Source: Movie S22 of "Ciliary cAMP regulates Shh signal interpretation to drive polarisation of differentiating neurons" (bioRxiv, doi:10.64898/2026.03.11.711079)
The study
The authors film newborn neurons in living slices of chick embryo spinal cord, and test how Shh signalling through the primary cilium, including its modulators Smo and GPR161, affects F-actin and axon formation.

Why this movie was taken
It is the control for knockdown of GPR161. Embryos were electroporated with an RNAi construct against firefly luciferase (Luc RNAi; it also expresses RFP, magenta, marking transfected cells) and F-Tractin-GFP (green, labels filamentous actin). Neurogenin-2 was added to promote neuronal differentiation. Slices were cultured and filmed on a widefield microscope at 37°C, with optical sections 1.5 µm apart. Single panel. Magenta is visible in the first frame, which has no clock; the last frame appears green only and its clock reads 9:20, taken as h:min. The methods give 5 min between images for F-actin. No scale bar is visible, and the tissue orientation is not stated for the movie.

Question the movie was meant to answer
In a differentiating neuron with the control construct, where is F-actin found over time, and what happens to the cell's shape and any projections?

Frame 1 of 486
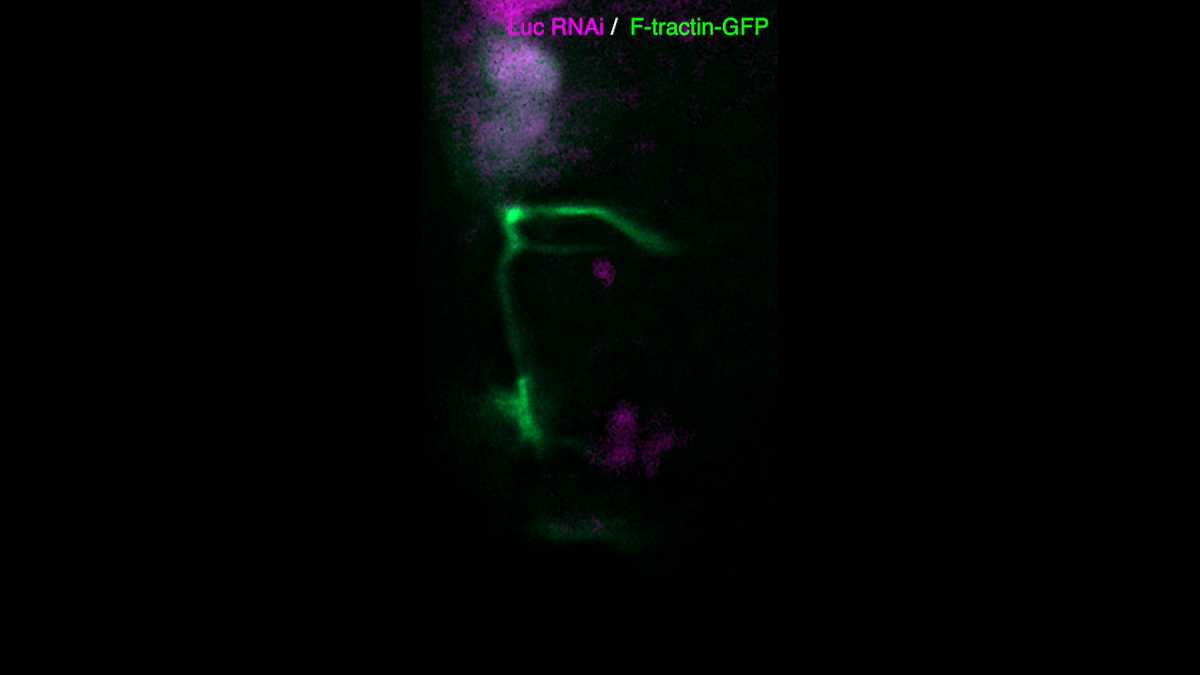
Newborn neurons in the embryonic spinal cord start out as elongated cells spanning the neuroepithelium. Earlier work in chick shows that they pinch off their apical tip, withdraw the apical process, rebuild a primary cilium and then extend an axon, switching from canonical, Gli-driven Shh signalling to a non-canonical form as they do so (PMC7252506). Actin filaments drive much of this remodelling: contractile networks pull processes in, while polymerising networks push filopodia and growth cones out. At the cilium, Smo promotes Shh signalling and GPR161 restrains its canonical branch, largely by keeping cAMP/PKA activity high. The study asks whether this pathway shapes actin and axon formation. Luciferase RNAi has no chick target, so this cell should show the behaviour with GPR161 intact.

The neuron already seems to be polarised and carrying projections. RFP and diffuse F-Tractin overlap in a blurred mass that is probably its soma, partly out of focus, although more than one cell may contribute. F-actin is concentrated in a compact spot beside this mass, where a long bent process leaves. Just beyond, a thinner branch emerges, and the main shaft continues to a splayed, actin-rich region with a side protrusion, resembling a growth cone or branch point. One frame cannot show which projection will become the axon, or whether any is growing or retracting.

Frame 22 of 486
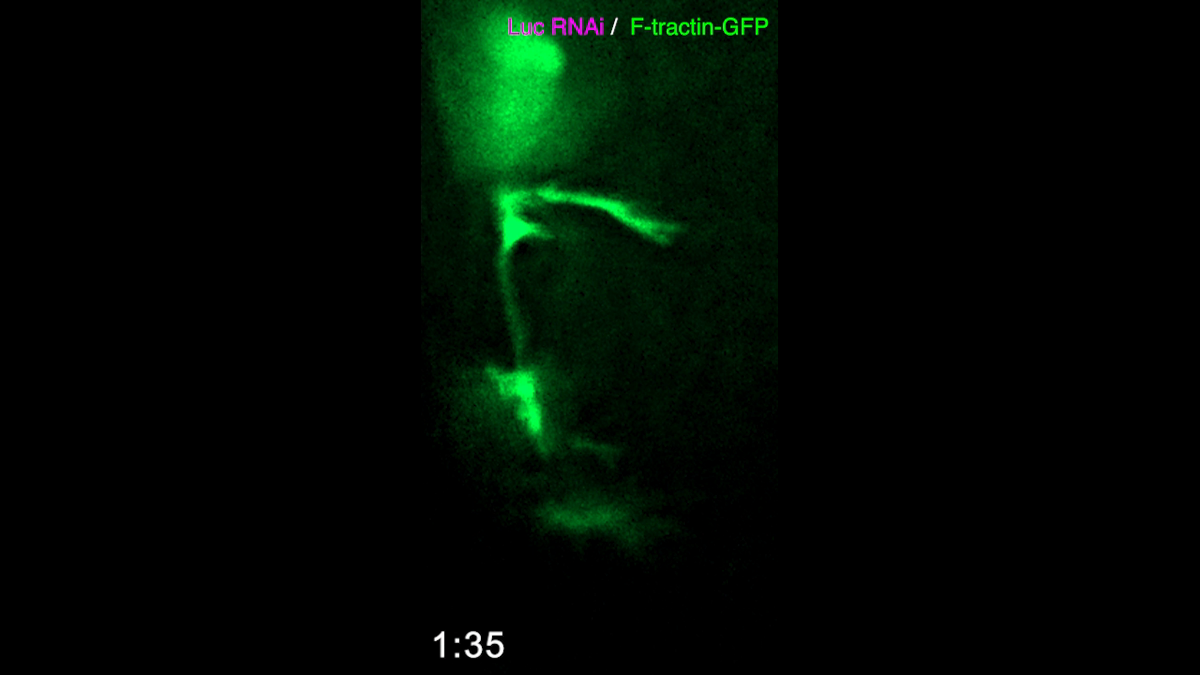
The neuron's actin is being rebuilt at the branching site beside the soma, while the overall layout of its processes holds. F-Tractin was concentrated in a compact spot where the long bent process leaves; that spot is now more diffuse, and the strongest accumulation is a triangular wedge at the base of the thinner branch. The branch's faint outer shaft is no longer visible, leaving a short taper, so it has probably retracted with actin collecting at its base, although drift out of focus could hide the shaft. The long process persists and its tip now looks split, and the distal actin-rich region has changed outline, consistent with continuing filopodial turnover.

The opening two-colour picture stays unchanged until it carries the clock 1:30, so the change may span only five minutes, a plausible pace for actin-driven protrusions. The generally stronger signal reflects a display change and is not evidence for more F-actin.

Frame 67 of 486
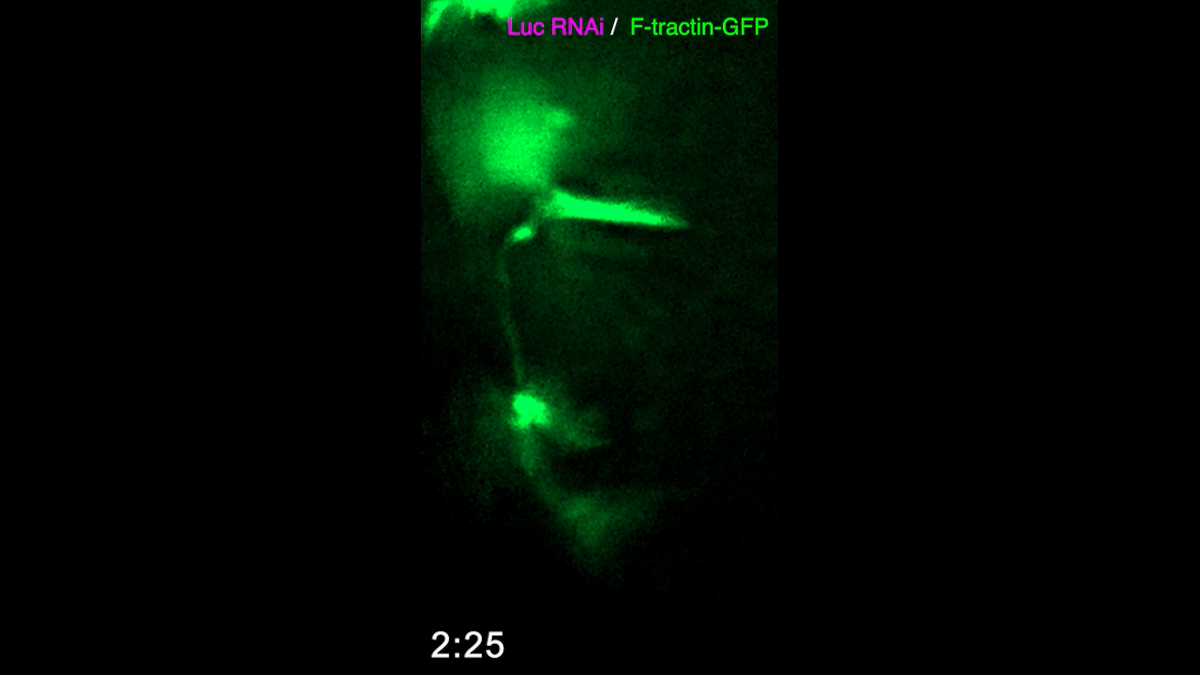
The neuron is protruding, then consolidating actin beside the soma. By 1:40 the wedge had opened into a fan of parallel F-actin bundles, so it was protruding again rather than only storing actin from a retracted branch. The fan faded by 2:00. From 2:05 the side process and the shaft to the distal region met in a Y, and by 2:25 actin lay mainly in one thick, straight, tapering spike. Adjacent bundles probably zippered together through cross-linkers such as fascin, although overlap in depth could mimic merging.

The blurred soma has moved toward this junction while the distal site shifted little, suggesting translocation. Part of this shift is the loss of the mass's rear lobe, which faded by 2:25; that could be the soma's rear being drawn in, a neighbouring cell leaving the focal plane, or a focus change. An actin focus remains on the thin shaft. At the distal site, side protrusions extended by 2:10–2:15, then gave way to a compact knot. The shaft now appears to continue to a dimmer splayed ending, so the knot looks more like a branch point than the growth cone. The axon's identity is still unsettled.

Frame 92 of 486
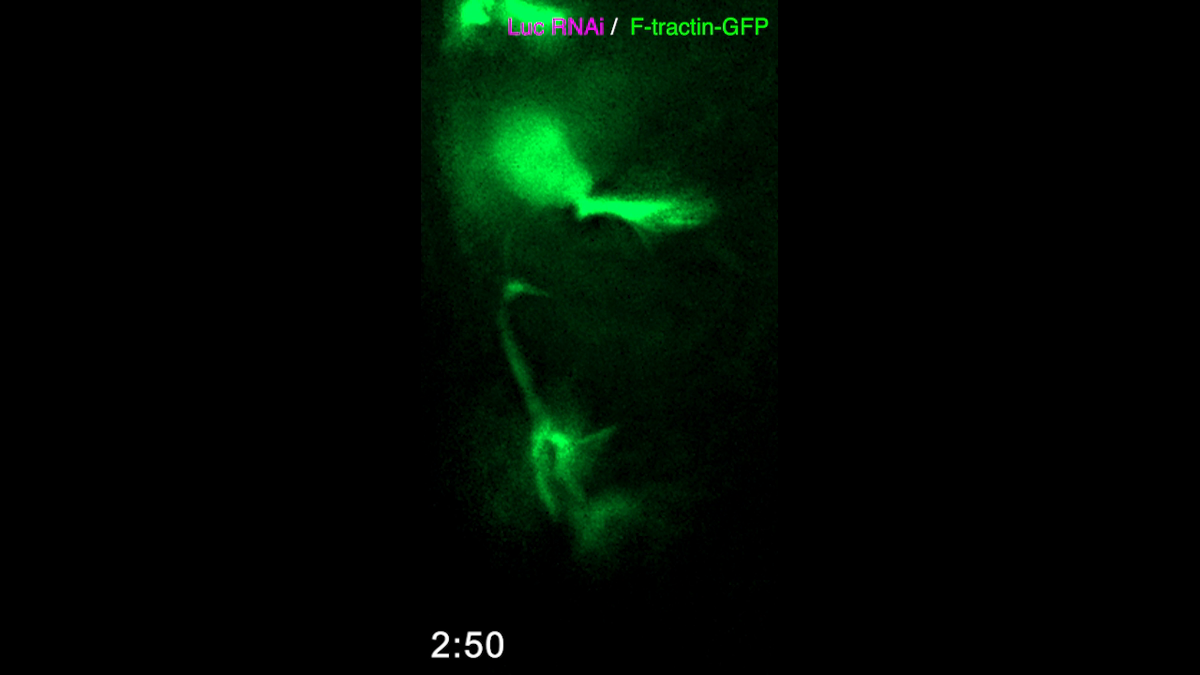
The neuron is turning the spike beside its soma into a growth-cone-like process while its older connection to the distal site weakens. The spike's pointed tip blunted by 2:30, a side filopodium appeared by 2:40, and the end forked at 2:45 before splaying into a brush of F-actin bundles at 2:50. Its base stayed compact, so the actin bundles probably loosened and polymerised mainly near the tip. The soma now tapers directly into this base, which makes it a candidate axon, though lasting extension is not yet shown.

On the older process, the actin focus shifted away from the soma and now carries a small spike, while the shaft behind it has nearly vanished. This could be thinning, local actin loss or the start of detachment; leaving the focal plane would look similar. The distal knot opened into two limbs with a changing side filopodium, so that region remains active.

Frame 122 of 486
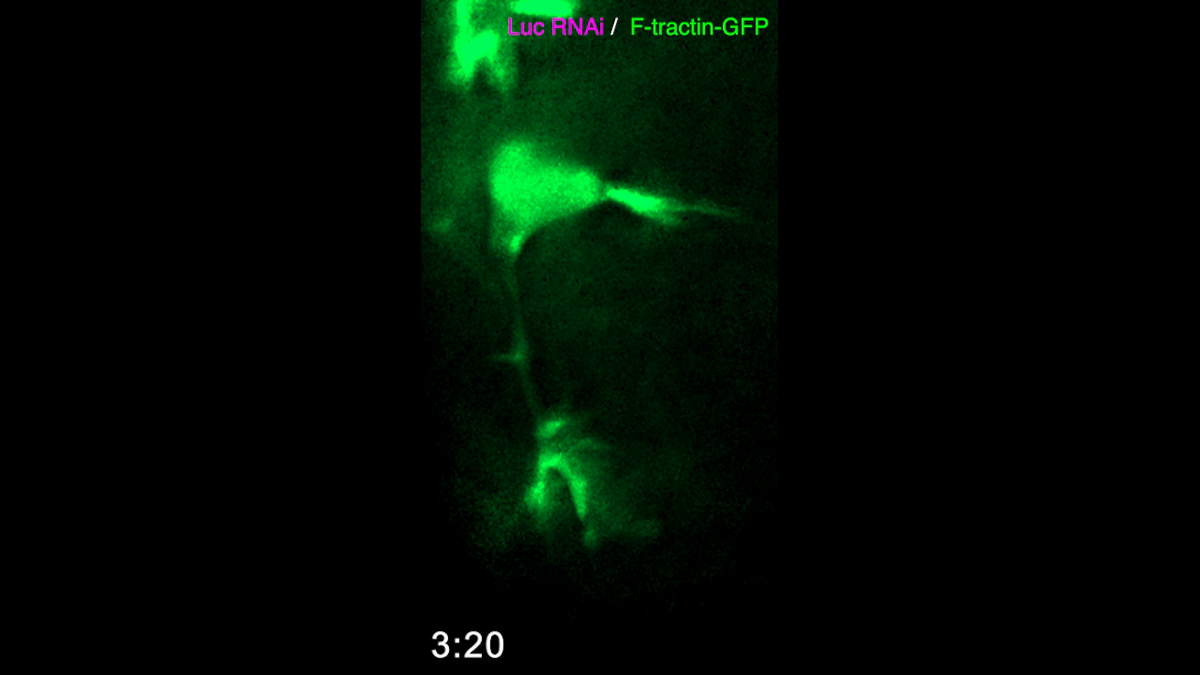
The neuron is now clearly drawn out toward two processes, and its older connection has not broken. By 3:00 that shaft ran continuously from soma to distal site, so its near disappearance at 2:50 was probably loss of focus or local actin, not detachment. The soma has sharpened into a triangle, with one corner feeding each process; better focus contributes.

At the candidate axon, the brush has not become lasting growth. A side lobe at 2:55 gave way to a thin side filopodium at 3:00, then the bundles narrowed into a tapered spike by 3:10. By 3:15 dense actin had withdrawn to a short wedge with a fine filopodium ahead, and at 3:20 the wedge forked slightly. A narrow, F-actin-poor neck separates it from the soma, which has advanced on that side, perhaps pulled forward.

Small actin swellings and spikes appear at changing points on the older shaft, suggesting local assembly or travelling patches. Its distal end keeps reorganising, ending as an arch with two limbs, without clear net advance.

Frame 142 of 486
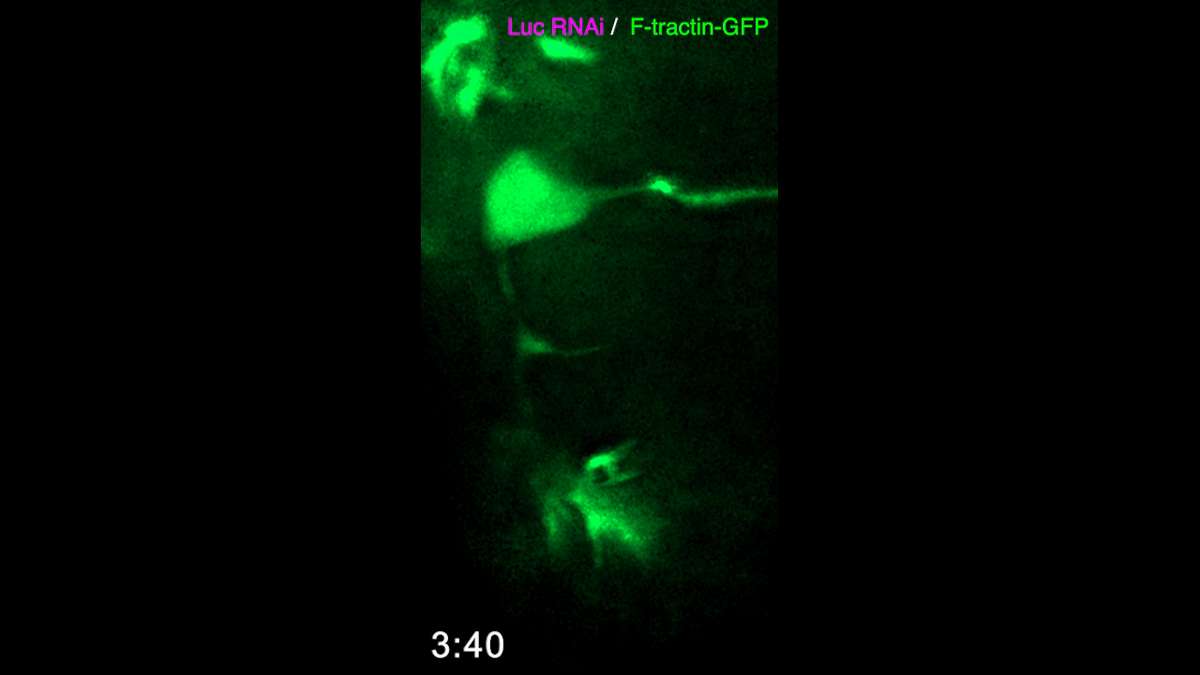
The neuron is shifting F-actin outward along its candidate axon: the actin-rich front moves away from the soma and leaves a thin, F-actin-poor shaft behind. At 3:20 the dense wedge began almost at the soma; it moved outward by 3:25, trailed a narrow shaft by 3:30, and at 3:40 the process runs out of view, the dense front having advanced by about one soma diameter in 20 min. A fine filopodium had already reached almost this far at 3:15 before shortening, so the new feature is the thick actin following it rather than a much greater reach. The process is also bent from 3:30, so it does not look pulled taut. It remains only a candidate axon. The faint shaft seemed interrupted at 3:35 but was continuous again at 3:40, arguing against severing. A bright actin focus now marks its kink, perhaps a new actin patch or nascent branch.

The soma's shoulder has drawn back into a smoother cone, so forward pulling of the cell body is not evident here. On the older shaft, the small spike disappeared by 3:25, then a longer filopodium grew from the opposite side by 3:30 and persists, while the shaft dims. The distal arch opened into a changing fan of limbs and filopodia.

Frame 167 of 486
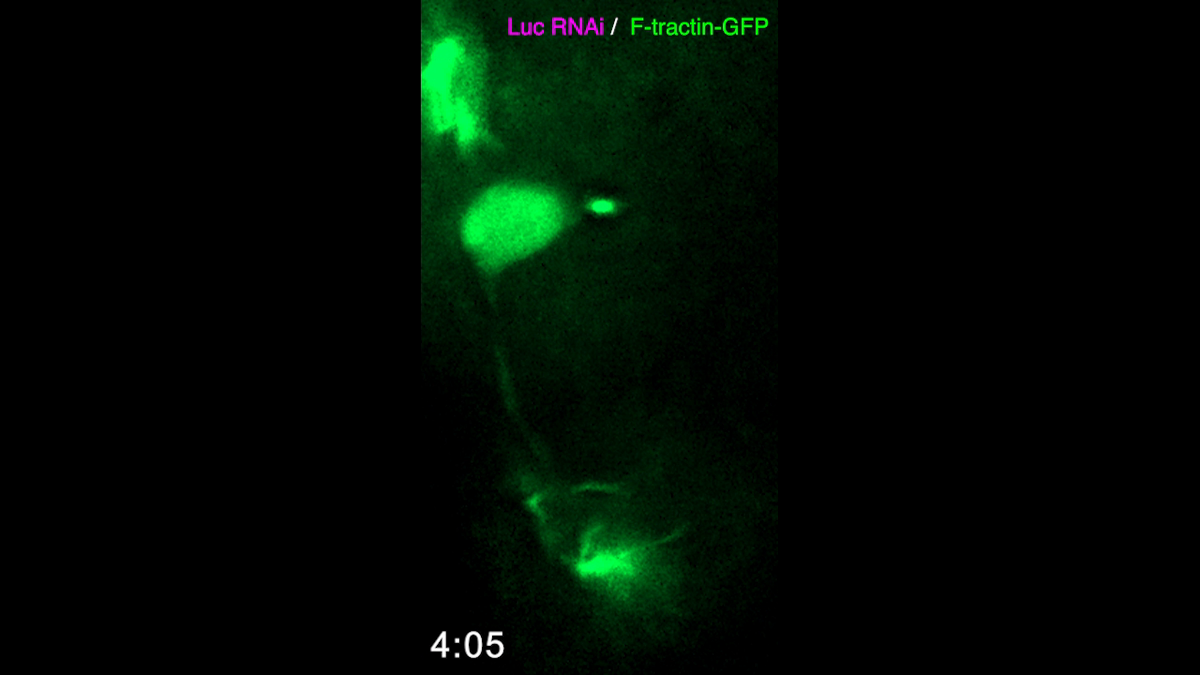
The neuron is withdrawing the side process that looked like its candidate axon. The kink present at 3:40 had spread into a wave along the shaft at 3:45, as if it had lost tension, and its tip was back in view by 3:50. It then shortened stepwise, with F-actin gathering into a bright focus by 3:55 and a compact bead close to the soma at 4:05. This ordered shortening favours retraction over focus loss, and it argues against this process being the axon. Weakened tip adhesion and actomyosin contraction probably drive it, although neither is labelled. The faint link to the soma could also hide a break.

As the process shortened, the soma lost its cone on that side, rounded up, and now tapers toward the older process. That shaft has lost its mid-length filopodium, and actin swellings appear progressively nearer the distal site, possibly travelling patches. The distal site condensed into a bright knot with changing filopodia and sits slightly farther from the soma, making this process the stronger axon candidate.

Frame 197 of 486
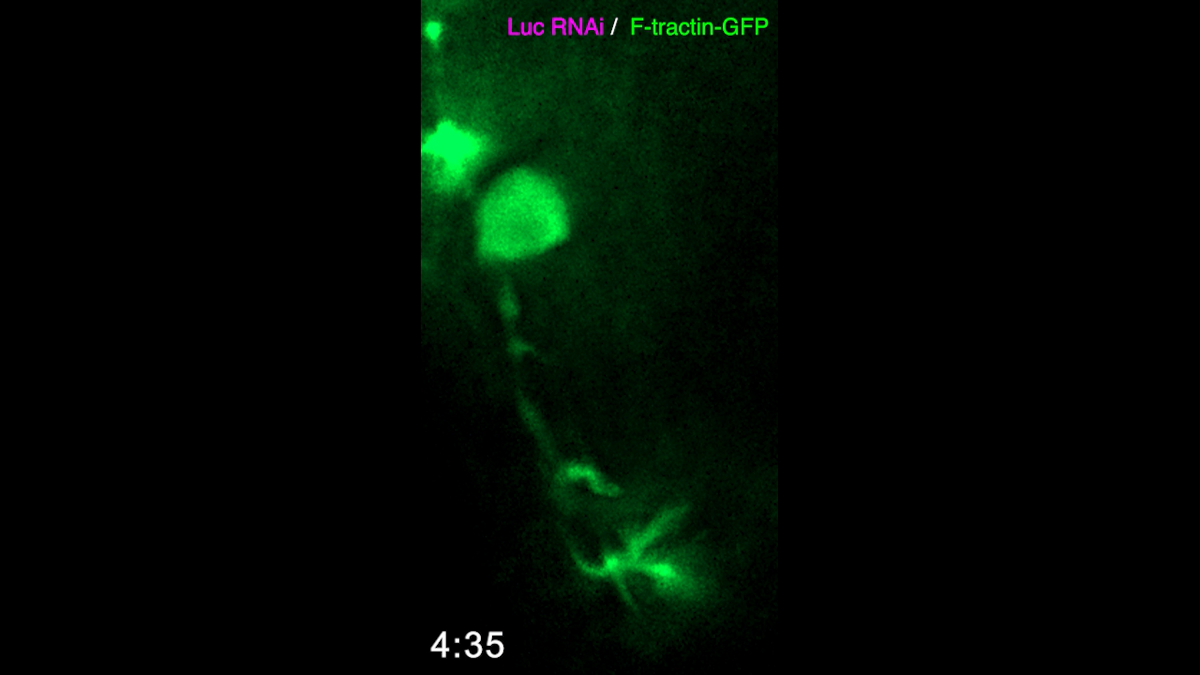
The neuron has finished withdrawing its side process and now keeps one visible process, the older one. The actin bead became a short spike touching the soma at 4:10 and was gone by 4:15, when that corner of the soma was brighter. This fits reabsorption and makes the break I allowed for unlikely. The soma then rounded and became a dome with its flatter base toward the remaining process, strengthening that process as the axon candidate.

Its distal end is spreading: the knot opened into limbs from 4:10 and a star of F-actin bundles by 4:30, resembling an exploring growth cone, though its hub barely advanced. Nearer the soma, a separate side protrusion appeared by 4:25 and is now a curved, thicker hook, possibly a young branch. A shaft swelling moved slightly outward at 4:10–4:15 and faded; two others are visible at 4:35, so actin patches probably form repeatedly.

Behind the soma, an actin-rich structure compacted and came closer. It may be a neighbouring cell; no link to this neuron is visible.

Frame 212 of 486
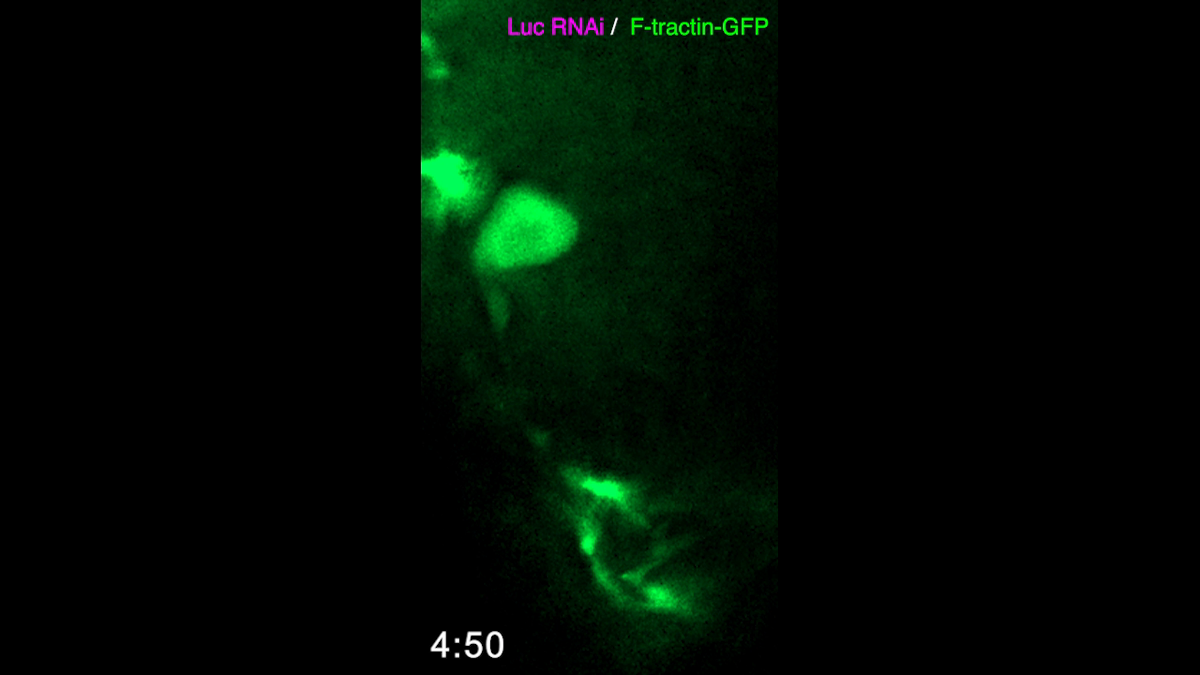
The neuron is redistributing F-actin within its remaining process, and both ends of that process stay active. The hook I called a possible young branch condensed into a short, bright bar at 4:40, then put out filopodia by 4:45, so it is a protrusive site. At the distal site, the star lost its central hub: one limb stretched into a long spike at 4:40, then gave way to shorter, fainter ones. By 4:50 a curved, beaded actin strand joins the two sites, so they may be arms of one broad growth cone, or sister branches. Their front has not clearly advanced.

The soma is drawn out again toward this process, changing from a dome to a triangle, and a tapering base appears below its corner by 4:45. Tension along the shaft could explain this. The mid-shaft swelling, spiky at 4:40 and compact at 4:45, is gone at 4:50, when the shaft is almost invisible. Because earlier gaps closed again, low actin or focus loss is likelier than severing.

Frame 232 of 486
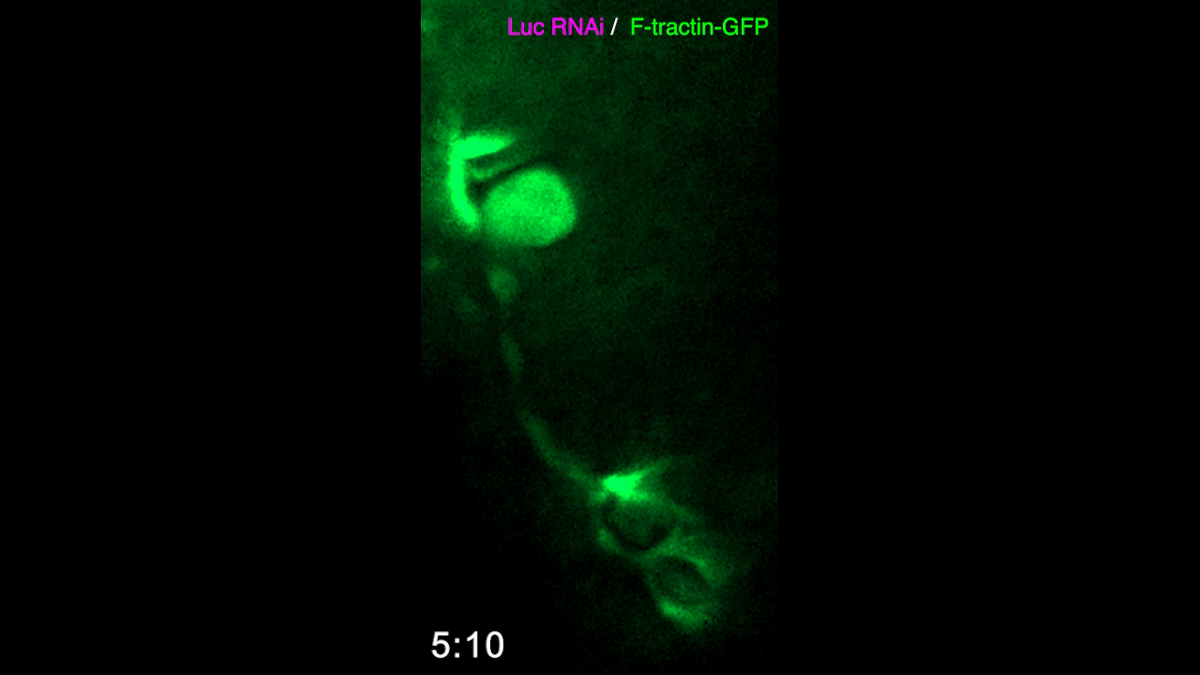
The neuron keeps its single process intact and is reshaping the actin at its far end. By 4:55 the shaft ran continuously from the soma again, so the gap at 4:50 was not severing. At 5:10 the shaft carries separate swellings near the soma, which has relaxed from a triangle into a rounder shape and shifted slightly away from the process. Pull from the shaft may therefore have eased.

At the distal end, both protrusive sites sent out filopodia, longest at 5:05. By 5:10, F-actin outlines two rounded, actin-poor spaces. Filopodia and veils of one broad growth cone may have curved around unlabelled cells, or a thin sheet may have actin-rich margins. The farthest edge has advanced only slightly.

Behind the soma, the actin-rich structure changed from a star into a bracket, with arms over and against the soma. It is probably a neighbouring cell's protrusion exploring this neuron's surface, though apparent contact could be overlap in depth.

